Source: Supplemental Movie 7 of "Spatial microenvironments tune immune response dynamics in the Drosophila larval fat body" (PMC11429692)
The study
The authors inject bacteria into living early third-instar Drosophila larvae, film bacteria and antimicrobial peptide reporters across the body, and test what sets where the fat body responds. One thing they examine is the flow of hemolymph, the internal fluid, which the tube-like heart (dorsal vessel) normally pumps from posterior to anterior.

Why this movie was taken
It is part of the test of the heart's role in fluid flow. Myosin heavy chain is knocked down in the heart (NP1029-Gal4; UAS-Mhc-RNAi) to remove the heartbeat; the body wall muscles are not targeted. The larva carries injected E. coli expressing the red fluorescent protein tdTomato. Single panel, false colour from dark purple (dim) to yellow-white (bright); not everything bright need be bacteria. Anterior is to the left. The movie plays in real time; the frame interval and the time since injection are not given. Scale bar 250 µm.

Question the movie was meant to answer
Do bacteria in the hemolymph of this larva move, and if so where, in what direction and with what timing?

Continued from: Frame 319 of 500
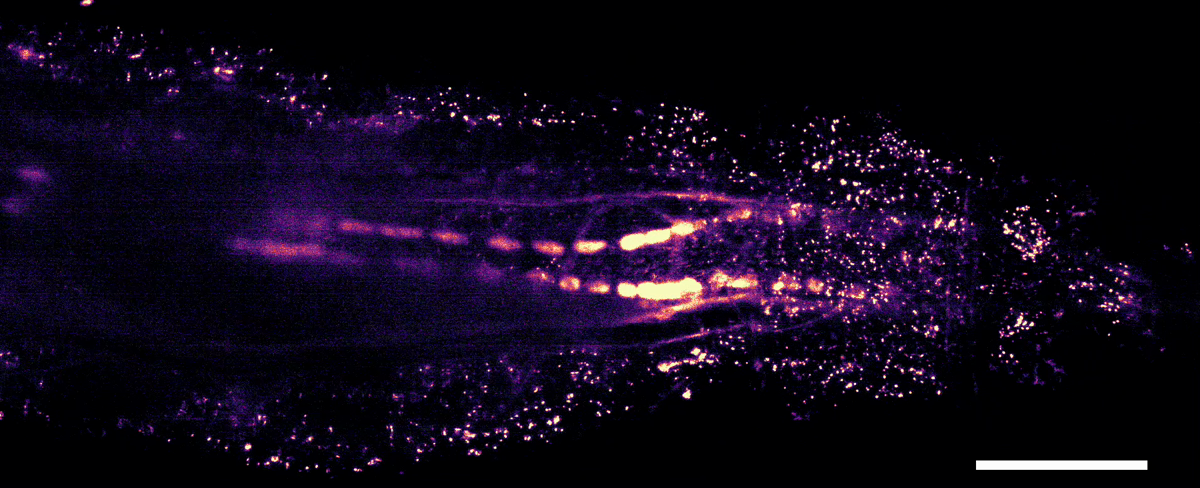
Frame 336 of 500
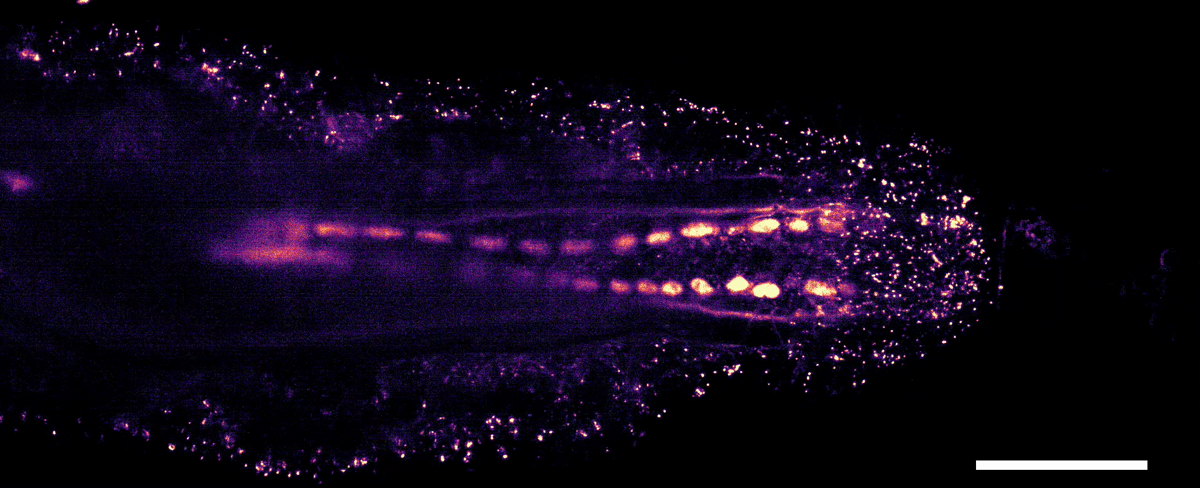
The hind body releases its contraction, and bacteria flow back toward the tail as the segments lengthen. Along both flanks beside the chamber, bacteria run backward at about 2 µm per frame, the fastest near 6, and single ones cover 75 to 80 µm. Between the rear nephrocytes, puncta shuttle by several µm per frame in both directions while the tail's clusters hold still, so some bacteria there are free and slosh locally. Farther forward, one flank still drifts forward at about 1.5 µm per frame, so flow is not uniform along the body.

The longitudinal muscles over the chamber are probably relaxing. Pericardial cells ahead of mid-chamber go forward about 10 to 30 µm, while those behind slide back 25 µm near mid-chamber, rising to about 50 µm at the rear. Crowded nephrocytes separate into single cells, and the two rows keep nearly the same spacing, so no lateral heartbeat shows.

Wall puncta over the rearmost nephrocytes thin out, reversing the earlier tilt. The tail's clusters fade late and together; the tail tip has probably tucked or dipped out of focus.

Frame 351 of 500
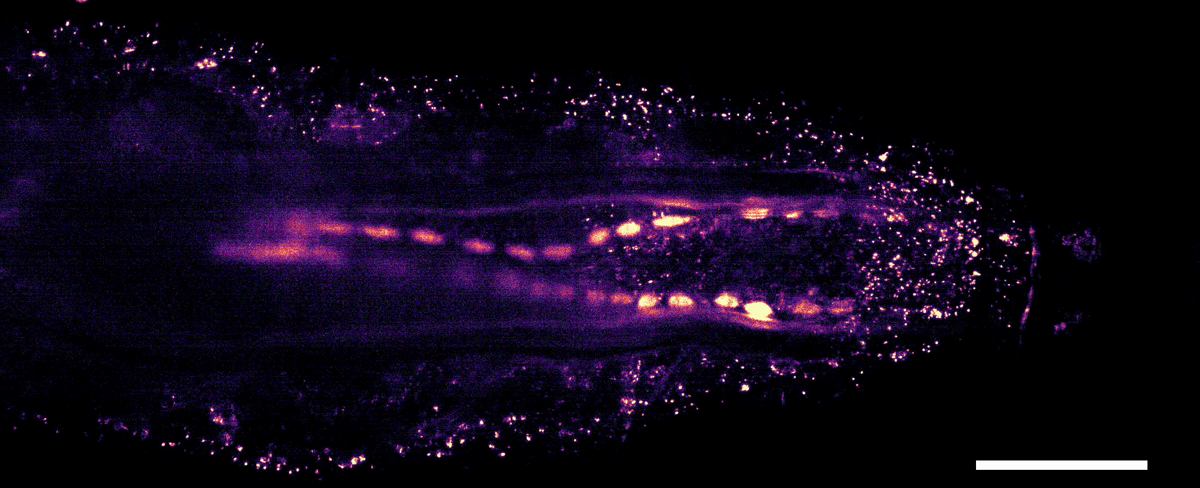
Bacteria inside the heart corridor run backward while the tissue around them goes forward. At the front of the chamber, puncta between the rows move toward the tail at 3 to 4 µm per frame, the fastest near 7, and one covers about 65 µm; the nephrocytes beside them slide forward at 1 to 4 µm per frame. Attached bacteria could not do this, so these are probably free, in the heart or in hemolymph just above or below it. The direction is opposite to normal heart pumping.

The chamber region bulges at the same time. Pericardial cells near its front slide forward about 40 µm and those toward its rear 10 to 20 µm, and the tail end moves back, probably as muscles shorten ahead and relax behind. The rows part steadily by up to about 45 µm, closing in on the flanking tracheae. Such widening might lower pressure and draw fluid in. Displaced gut or fat body may push the rows apart, or alary muscles pull them. A slow, one-way opening without rebound is not evidence of a beat.

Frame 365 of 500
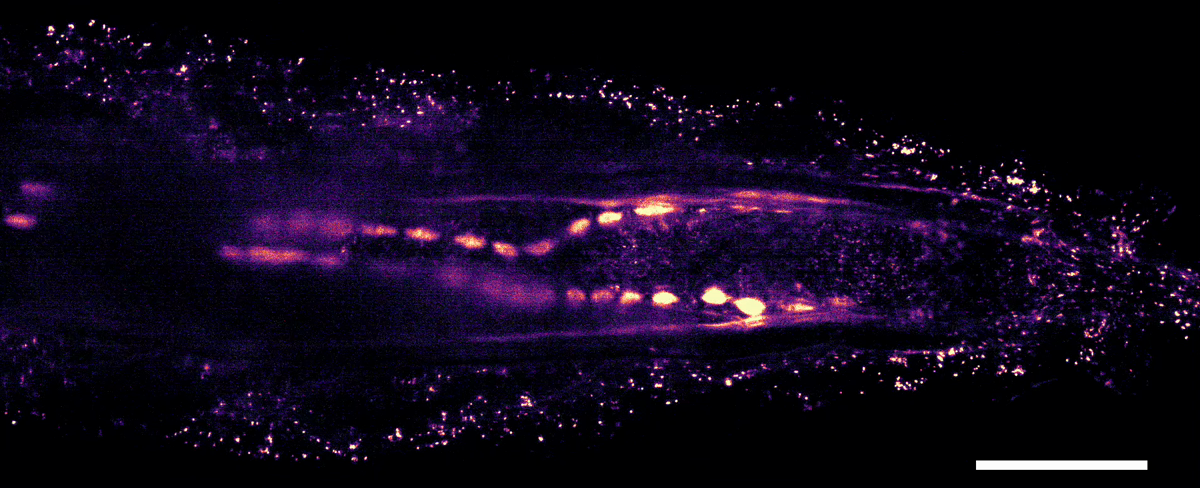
The tail stretches back at least 40 µm and untucks, and hemolymph rushes backward to fill the lengthening hind body. Bacteria beside the rear chamber, just outside one trachea, reach about 10 µm per frame and travel 75 to 95 µm; the anterior flanks follow with backward runs of about 4 µm per frame. Between the rows at the chamber's front, bacteria still move backward at about 3.5 µm per frame, then slow, although the nephrocytes beside them slide forward.

A transverse band of puncta sharpens across the chamber and beyond both rows. The band stays at one level, but puncta within it move backward, so it is partly a zone in focus through which free bacteria pass. Some may be in sessile hemocytes, which in other larvae attach to the inner body wall (PMC4359741).

Pericardial cells at the front of the chamber slide forward about 25 µm and the chamber's front widens roughly 10 µm more without rebound. The paired tail clusters, probably at the posterior spiracles, brighten and retreat with the wall just ahead of them, as attached puncta should.

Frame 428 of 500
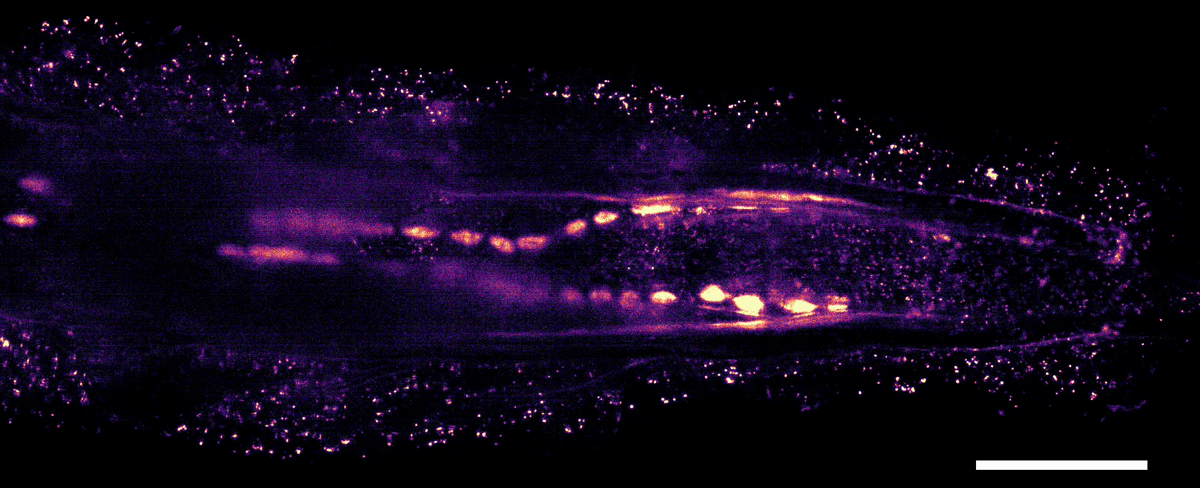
The larva ends its movement with a quick adjustment of the tail wall, then rests with the heart region held wide, and the backward flow fades. On both sides bacteria keep drifting toward the tail at about 1 µm per frame, slowing to about 0.5; a few cover 75 to 85 µm over some 50 frames. Outer-rim puncta stay still.

Between the rows of the rear chamber, bacteria oscillate. They shift lengthwise by about 3 to 5 µm and back roughly every 5 to 6 frames, all in step, for most of the rest, with no net travel. The nephrocytes beside them move by well under 1 µm and the rows keep their wide spacing. The regular tempo suggests a residual heart twitch or another rhythmic muscle such as gut or alary muscle, and the missing net travel shows that it does not pump.

Early on, a wall cluster near the tail shifts forward about 30 µm while nephrocytes beside the rear chamber barely move, so the wall slides over deeper tissue. Puncta at the tail tip vanish, probably as the tip tucks under.

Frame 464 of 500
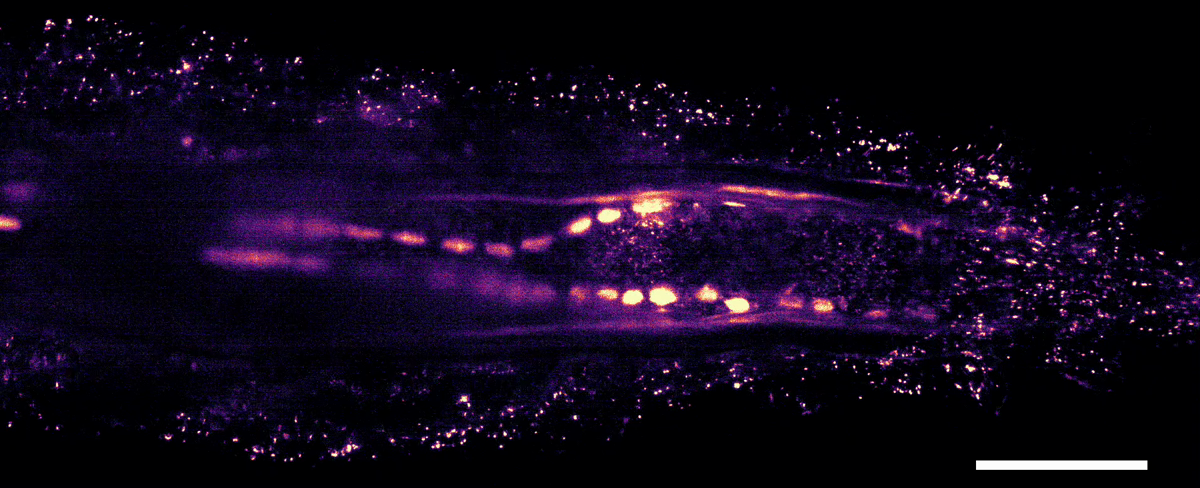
Bacteria in the heart corridor begin to run forward well before the hind body visibly contracts. From about frames 430 to 440, puncta between the rows of the rear chamber leave their to-and-fro motion and drift forward at about 2, later nearly 3 µm per frame, and single ones cover about 50 µm. Until about frame 457 the nephrocytes beside them creep by only about 0.5 µm per frame. Bacteria outside one trachea and near the tail's edges move forward too. Rising muscle tone in the tail probably raises pressure there and pushes fluid ahead. The direction matches normal heart flow, but the drift precedes a contraction and fades with it, so a pump is not needed.

Late in the interval the longitudinal muscles contract. The rear pericardial cells reach 15 to 20 µm forward and cells at the front of the chamber slip back by about 10 µm, while the rows keep nearly the same spacing. Flank bacteria then also run forward, at up to 4 µm per frame. Dense puncta cover the tail as tracheal ends vanish, so the dorsal wall has probably tilted into focus.

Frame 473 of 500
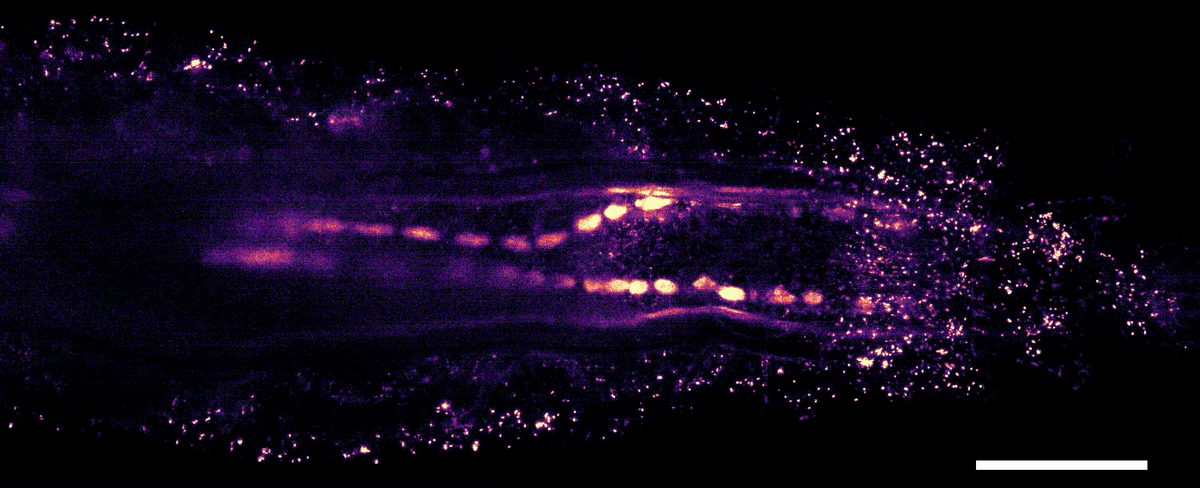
The hind body wall completes its contraction and then mostly holds it, driving bacteria forward. Beside the rear chamber and over the tail, puncta run forward at 1 to 3 µm per frame on average, the fastest at 4 to 7 or more, and individual ones cover 45 µm or more. Some are wall-bound and travel with the telescoping segments; others outrun the nephrocytes and are probably free. Between the rear nephrocytes the forward run continues at about 2 µm per frame, then breaks into short to-and-fro shifts among wall clusters that have stopped. The lengthwise streaks there are therefore probably free bacteria in sloshing hemolymph.

Rear pericardial cells go forward about 15 µm, nearly all in the first half, while those at the chamber's front and just ahead slip back 10 to 20 µm. A flank cluster beside the rear nephrocytes moves forward about 30 µm and then stays put, as attached bacteria or sessile hemocytes should. A sharp gap ahead of the tail's clusters is probably a fold between segments.

The rows drift sideways together and close by about 7 to 10 µm without pulsing.

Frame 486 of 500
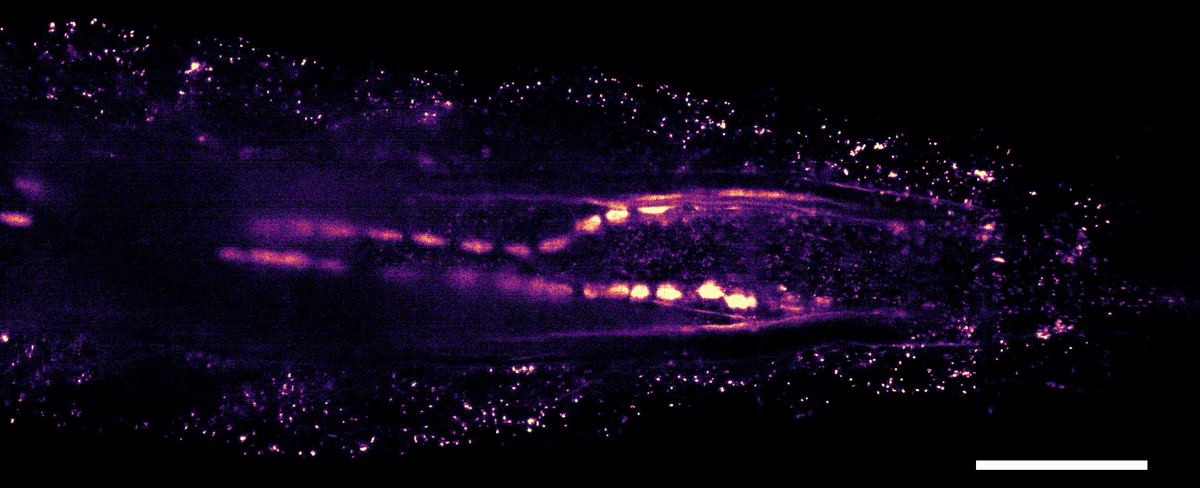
The hind body abruptly releases its contraction, and the longitudinal muscles over the chamber are probably relaxing. In the nearly still first half, puncta between the rear nephrocytes still shuttle by up to about 3 µm per frame in both directions while the wall clusters around them hardly move. Hemolymph therefore sloshes locally under the held contraction, with no net direction.

Most of the tissue shift then comes in one quick step, at about frame 480, and slows. The nephrocytes beside the rear chamber slide back about 10 to 15 µm and those at its front barely move, while the most anterior ones also move back about 20 µm. The chamber lengthens as the stretched tissue ahead shortens, much as elastic recoil would do. Puncta over the tail go back at nearly 3 µm per frame.

In that same step the dense puncta over the rear chamber thin out and the tracheae beneath sharpen, so the attached layer in the wall has probably tilted out of focus again. Tail clusters fade and scatter, probably as the fold opens. Both rows move sideways together by roughly 10 µm and keep their spacing, so no lateral heartbeat shows.

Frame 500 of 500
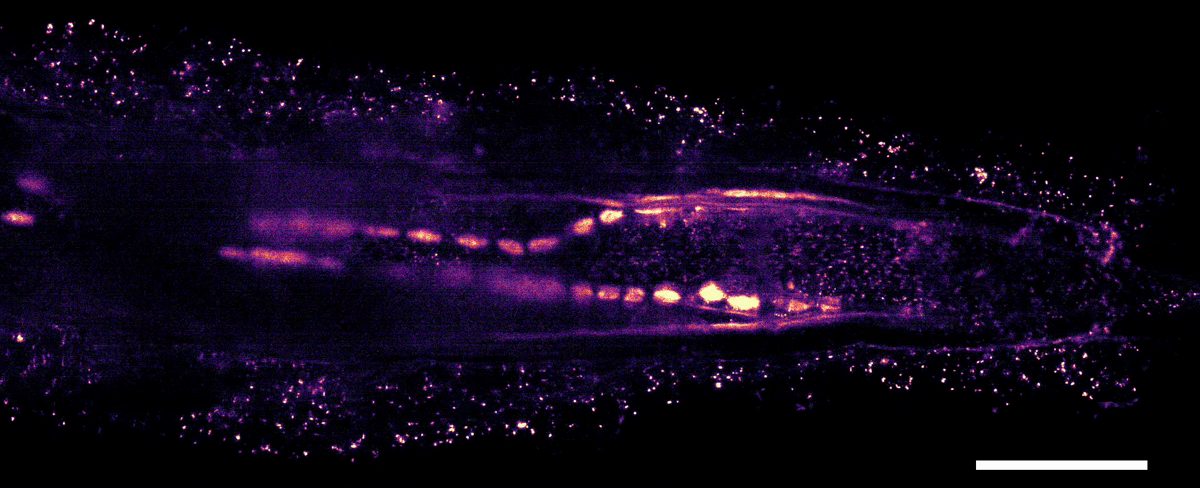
The hind body finishes recoiling, and bacteria again stream backward along both flanks. Beside the chamber and farther forward on one flank they run toward the tail at about 2 µm per frame, the fastest near 6, and single ones cover up to 65 µm; on the other flank ahead of the chamber they are slower, below 1. Nephrocytes move by 1 µm per frame or less and the outer rim shifts slightly forward, so the streaming bacteria are free. As after the first contraction, lengthening of the hind segments probably draws hemolymph back.

The clusters at the tail tip slide back 40 to 45 µm, mostly in the first half, as the tail unfolds; the tracheal trunks come into view almost to them, which supports their position at the posterior spiracles. Pericardial cells at the front of the chamber creep forward roughly 10 µm and the rear ones slip back about 10 µm. The two rows nearly keep their spacing.

Fine puncta between the rear nephrocytes show little net movement, so the flow passes outside the heart. Flow here follows body shape, as expected where the heart does not pump.

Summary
In a normal larva, the heart draws hemolymph in posteriorly and pumps it forward. Here, without heart myosin, body wall muscle moves the bacteria instead. Two populations show. Puncta on the outer rim and in wall clusters stay with the tissue and are probably attached or in sessile hemocytes. Puncta deeper along the flanks, and some between the nephrocyte rows, move independently and are probably free in hemolymph. A tail-first contraction (about 29 to 40) pushes flank bacteria forward; its release (53 to 95) lets them stream back. One flank then reverses and flows forward until about 175. After a rest, surges begin at about 264, before a squeeze toward mid-chamber (285 to 319) and recoil (319 to 365). Backward drift fades by 428. A last contraction (457 to 473) and release (480 to 500) repeat the forward-then-backward pattern. The heart corridor changes width slowly with body shape and shows no lateral beat.

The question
Yes, bacteria move, mostly along the flanks between body wall and fat body. Contraction of the tail drives them forward and re-expansion brings them back, typically at 2 to 4 µm per frame, the fastest near 10, with single runs of 50 to 130 µm. Direction reverses with body movement, can differ between the two sides, and fades at rest. Between the rows, bacteria ran backward at 336 to 357 and forward at about 440 to 464, but no sustained forward stream passes through the heart. A small rhythm of 5 to 6 frames shakes bacteria and nephrocytes lengthwise by a few µm without net travel. The movie thus fits lost pumping with transport by the body wall. Very fast or faint bacteria may be missed, and depth is unresolved.

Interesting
1. The rhythm is clearest between the rows at 365 to 425 (3 to 5 µm) and in nephrocytes at 131 to 257 (1 to 2 µm, opposite phase at the two ends of the chamber). In the study's movie of a larva with working heart flow, heart tissue also shakes lengthwise, by a micrometre or so about every 5 frames. A residual heart twitch is possible, as are alary muscle or gut. That the rhythm exists is clear; its source is unknown. A labelled heart wall with gut in view would test this.

2. On one flank, bacteria ran forward more than 100 µm (95 to 175) while the body was nearly still and the other flank drifted slightly backward. Hemolymph may circulate around the body without a heart, driven by small tone differences. Confidence is moderate. Inert beads tracked on both sides and in depth would test it.

3. The nephrocyte rows move between a narrow (131, 313) and a wide arrangement (1, 365, 500), the separation changing by some 35 to 45 µm. Corridor bacteria ran backward during the widening at 336 to 357, so widening may draw fluid in. The cause could be alary muscles, gut or hemolymph pressure. Silencing alary muscles while imaging gut and heart wall would separate these.

